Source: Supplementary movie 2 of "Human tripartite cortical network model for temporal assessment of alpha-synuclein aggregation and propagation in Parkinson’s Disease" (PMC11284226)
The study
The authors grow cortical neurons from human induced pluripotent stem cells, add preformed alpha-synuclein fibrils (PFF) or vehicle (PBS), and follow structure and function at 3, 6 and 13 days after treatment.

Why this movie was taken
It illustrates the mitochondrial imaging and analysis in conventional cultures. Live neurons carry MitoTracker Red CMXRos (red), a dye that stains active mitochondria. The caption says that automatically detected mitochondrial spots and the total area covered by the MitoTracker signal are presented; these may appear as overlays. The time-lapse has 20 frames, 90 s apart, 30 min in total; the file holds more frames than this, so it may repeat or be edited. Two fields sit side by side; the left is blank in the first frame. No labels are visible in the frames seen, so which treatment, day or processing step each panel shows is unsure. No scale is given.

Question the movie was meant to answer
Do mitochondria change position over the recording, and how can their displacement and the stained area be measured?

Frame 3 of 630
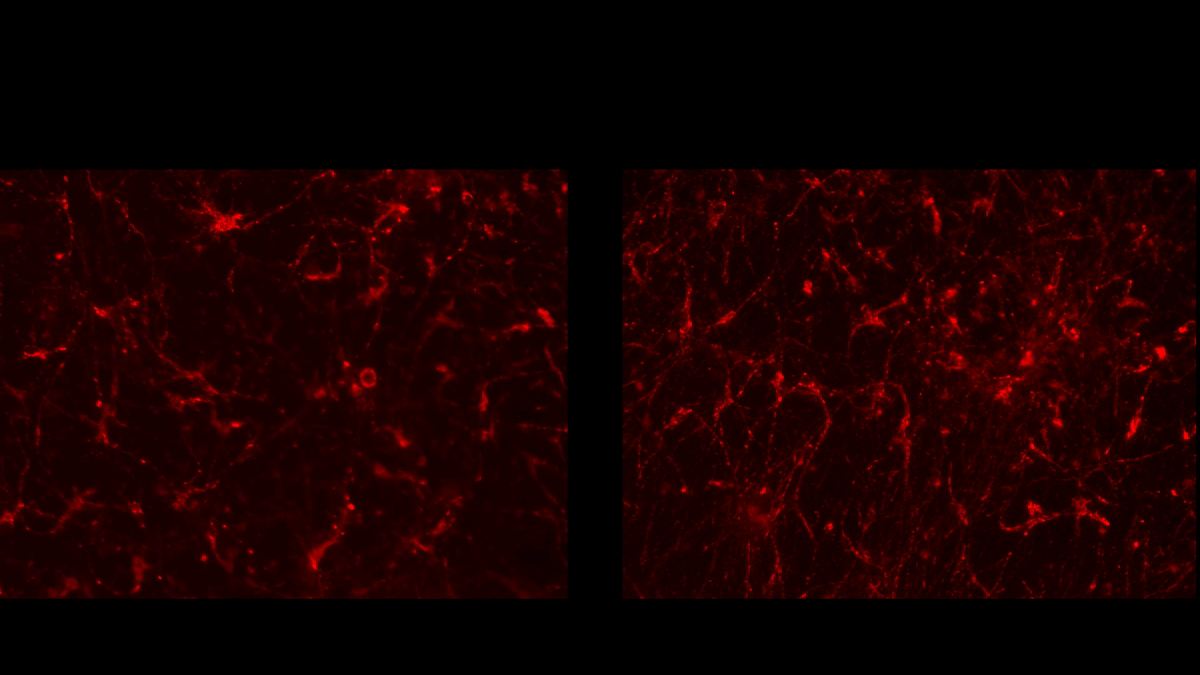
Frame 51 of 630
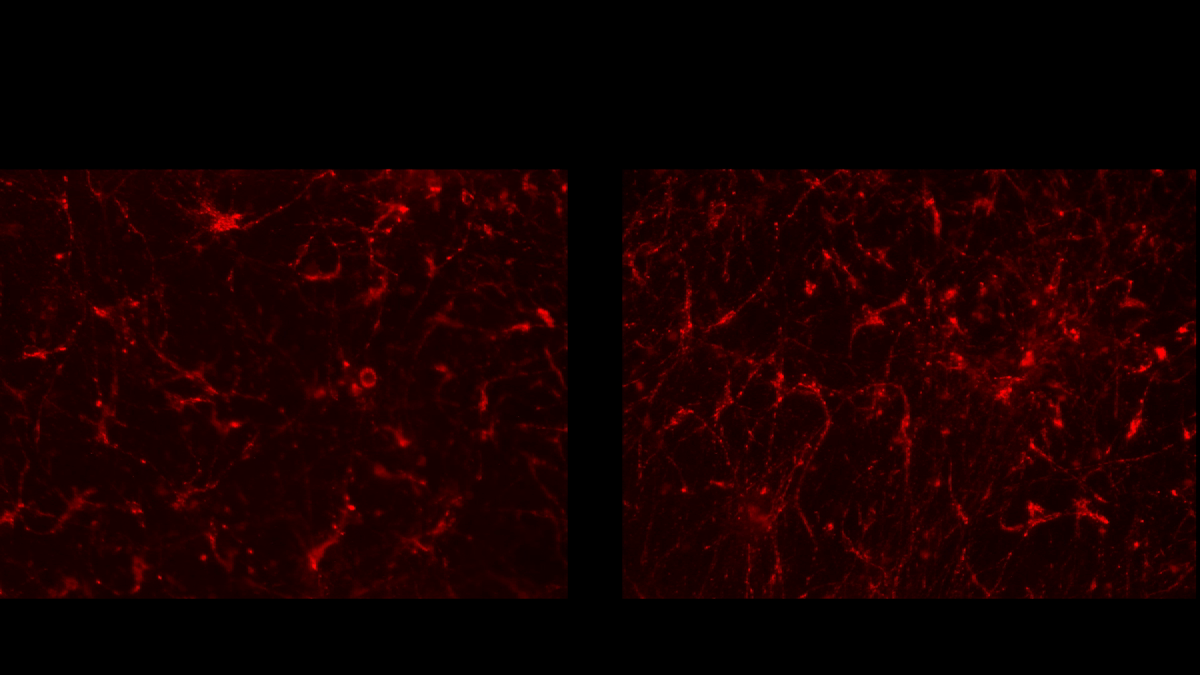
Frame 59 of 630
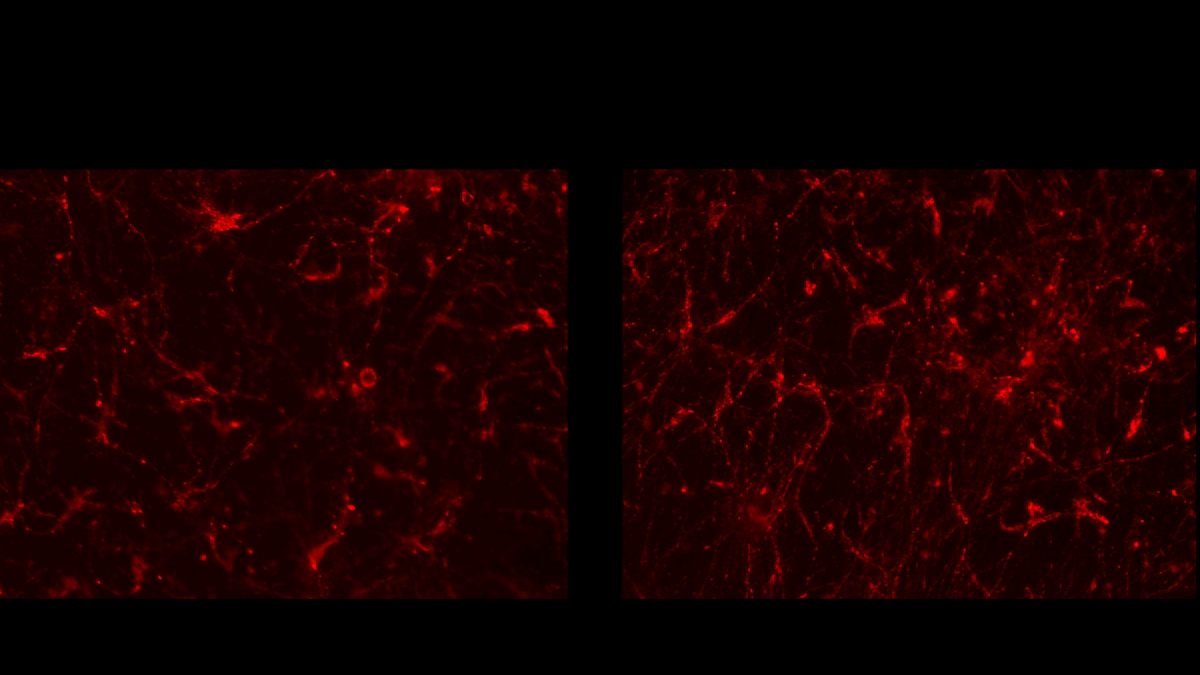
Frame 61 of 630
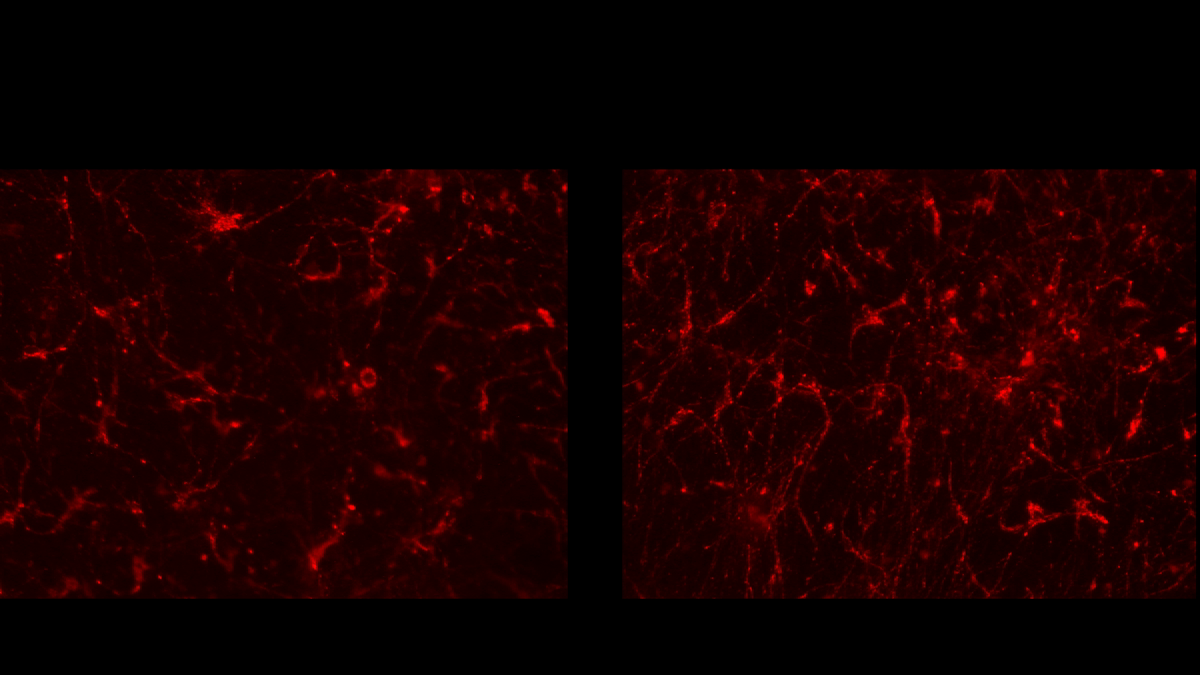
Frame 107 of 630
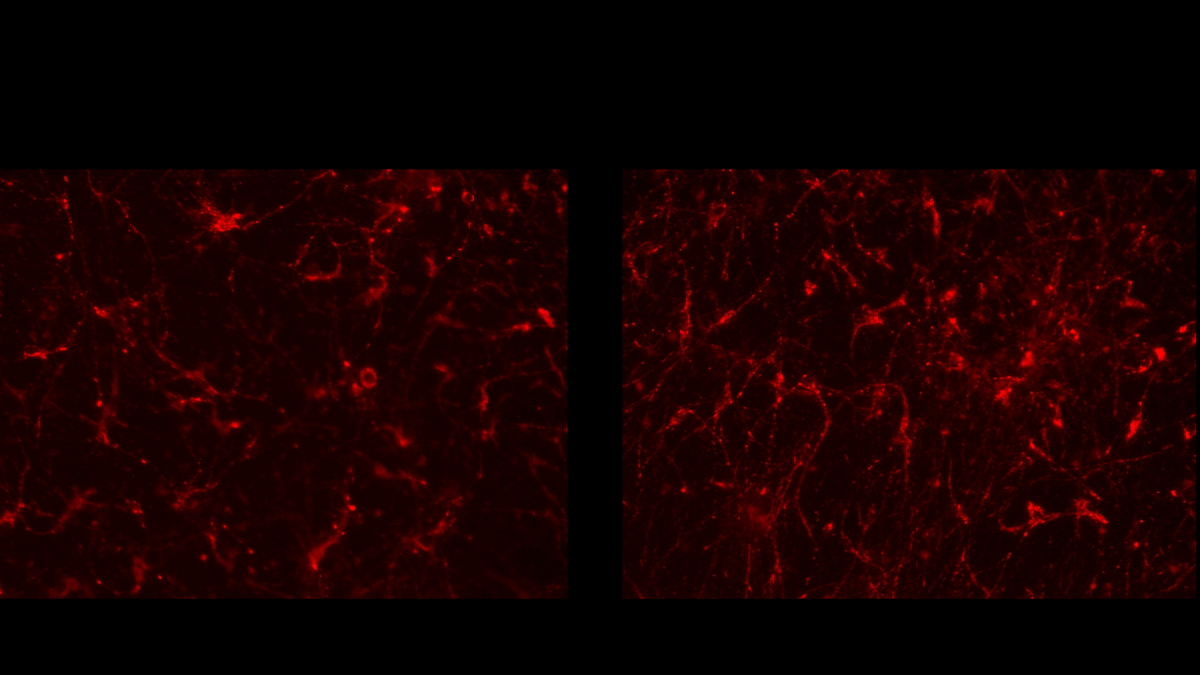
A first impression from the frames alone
Mitochondria-rich swelling slides inward about twice as far as the stained end behind it withdraws. The swelling travels roughly two and a half cell-body widths in small one-way steps. The stained end moves only about half as far, and the swelling thins as signal spreads along the shaft. The velocity order is informative. If a neurite anchored at the cell contracted uniformly and carried docked organelles, the distal end should move at least as fast as material nearer the cell. Here the nearer structure is faster, so simple bulk retraction, which the notes leaned toward, explains it poorly. Alternatives are a mitochondrial cluster moving relative to its neurite, a contraction localised between swelling and cell, or a travelling cytoplasmic bulge with a lagging tail. The stained end may not be the true neurite tip.

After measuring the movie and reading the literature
Retracting nerve process: bright swelling outpaces its tip
In one process of one fibril-treated human neuron culture, a mitochondria-rich swelling moved toward the thickly stained cell almost twice as far as the stained end behind it, most simply explained by a retraction in which the shaft next to the swelling shortens and the tail lags.

A process in the PFF-treated field runs from a thickly stained structure, presumably its cell, to a mitochondria-rich swelling with a short stained end beyond it. The first reader said the swelling travels inward about twice as far as the end. In this one process that is correct in substance; what drives it cannot be tested here, because only mitochondria are stained and nothing was inhibited.

The movie contains 31 real images, then a freeze. The swelling moves 36.6 px toward the cell, inward in 30 of 30 steps. The end moves 20-22.5 px in 8 of 10 threshold rules, a ratio of 0.55-0.61; the other two rules lose the dim tail and give 40 px. A line of signal just beyond the tip stays still, and drift and focus change are small. The lag arises because the end slows, from 0.87 to 0.40 px per step, while the swelling holds 1.2-1.4.

The reader argued that a faster inner structure speaks against bulk retraction. The landmarks give a mixed answer. In steps 20-30, speed rises in order from the cell end (0.12, 0.26, 0.52, 0.65) to the swelling (1.22), and falls behind it (0.68, 0.29; end 0.40). That fits a shortening inner shaft and a stretched outer piece. In steps 0-10, however, the three inner landmarks hardly move (0.04-0.09) while the swelling already runs at full speed. Shortening is therefore not shaft-wide at first; it must sit near the swelling, or the swelling is moving along its neurite. I favour a localised contraction, one of the reader's own alternatives, at about 55%, with a creeping mitochondrial cluster at 25%.

The swelling does thin: its excess signal falls by about half. Some signal remains in the tail, but the whole region loses a quarter of its signal, so spreading into the tail is only partly shown.

In the control field one spindle-shaped swelling also moves inward and its tail end keeps pace. Inward movement is thus not special to PFF, and the lag stands at one example. The other movies cannot test it.

The paper does not describe it in the passages and figures opened (Figs 5 and 9). The closest result is bulk retraction of docked mitochondria in chick axons after nocodazole, confined to the distal axon (PMC5544698). The lagging end is the difference. I score it as one new instance of a known process. A membrane marker would show whether the true tip lags.

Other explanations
1. A mitochondrial cluster creeping along its neurite while the neurite separately retracts. For: the swelling keeps steady speed while the end slows, and early on it moves with inner landmarks nearly still. Against: graded motion of shaft landmarks later. About 25%.
2. Travelling cytoplasmic bulge, or a small migrating cell with a trailing process. For: spindle shape, similar control spindle; inner shaft still at first. Against: it flattens rather than staying compact. No nuclear stain. About 15%.
3. Uniform bulk retraction of a neurite anchored at the cell. Against: end lags (8 of 10 thresholds) and early inner landmarks do not move. About 2%.
4. Artefact (drift, focus, threshold, video editing). Against: still line beyond the tip, slight focus change, threshold test. About 3%.

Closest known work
Nearest: PMC5544698 (passages opened). Chick sensory neurons with MitoTracker kymographs: after nocodazole growth cones retract (-27 um/h, n = 31 neurons) and docked mitochondria in the distal 75 um retract in bulk, with a profile mirroring growth (fastest next to the growth cone); those beyond 100 um are stationary. Same: distal bulk retraction, slower toward the cell, with little motion further in. Differs: drug-induced; I found no swelling outrunning the end in the passages read. Left as new: one untreated-by-inhibitor human process where the fastest point lies behind the stained end.
PMC6275320 (passages opened): review, neurites as contractile fluids with adhesion friction; general mechanism only.
PMC7563147 (passages opened): review, myosin II in retraction and retraction bulbs; general.
PMC4179426 (search opening only): actomyosin-driven neurite retraction. PMC5532600 (search opening only): cytoplasmic swelling in migrating cortical neurons, relevant to rival 2.
Trailing remnants behind retracting neurites: general knowledge; two searches found no open paper to confirm.

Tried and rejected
Drift, focus and bleaching as causes: too small. Threshold choice: 8 of 10 agree. Steepest-gradient end marker: jumps to the swelling late on, not used. Landmark speeds over unequal windows: replaced by common windows, which showed that the inner shaft is nearly still in steps 0-10. Swelling+tail signal rise: withdrawn as evidence of transfer after a fixed-region test. PFF effect: 30 of 532 complete tracks moved >10 px in PFF, 3 of 388 in control, but one field each with different density, so no treatment claim. The four other PFF track sites that I viewed (A-D) were not this kind of event.

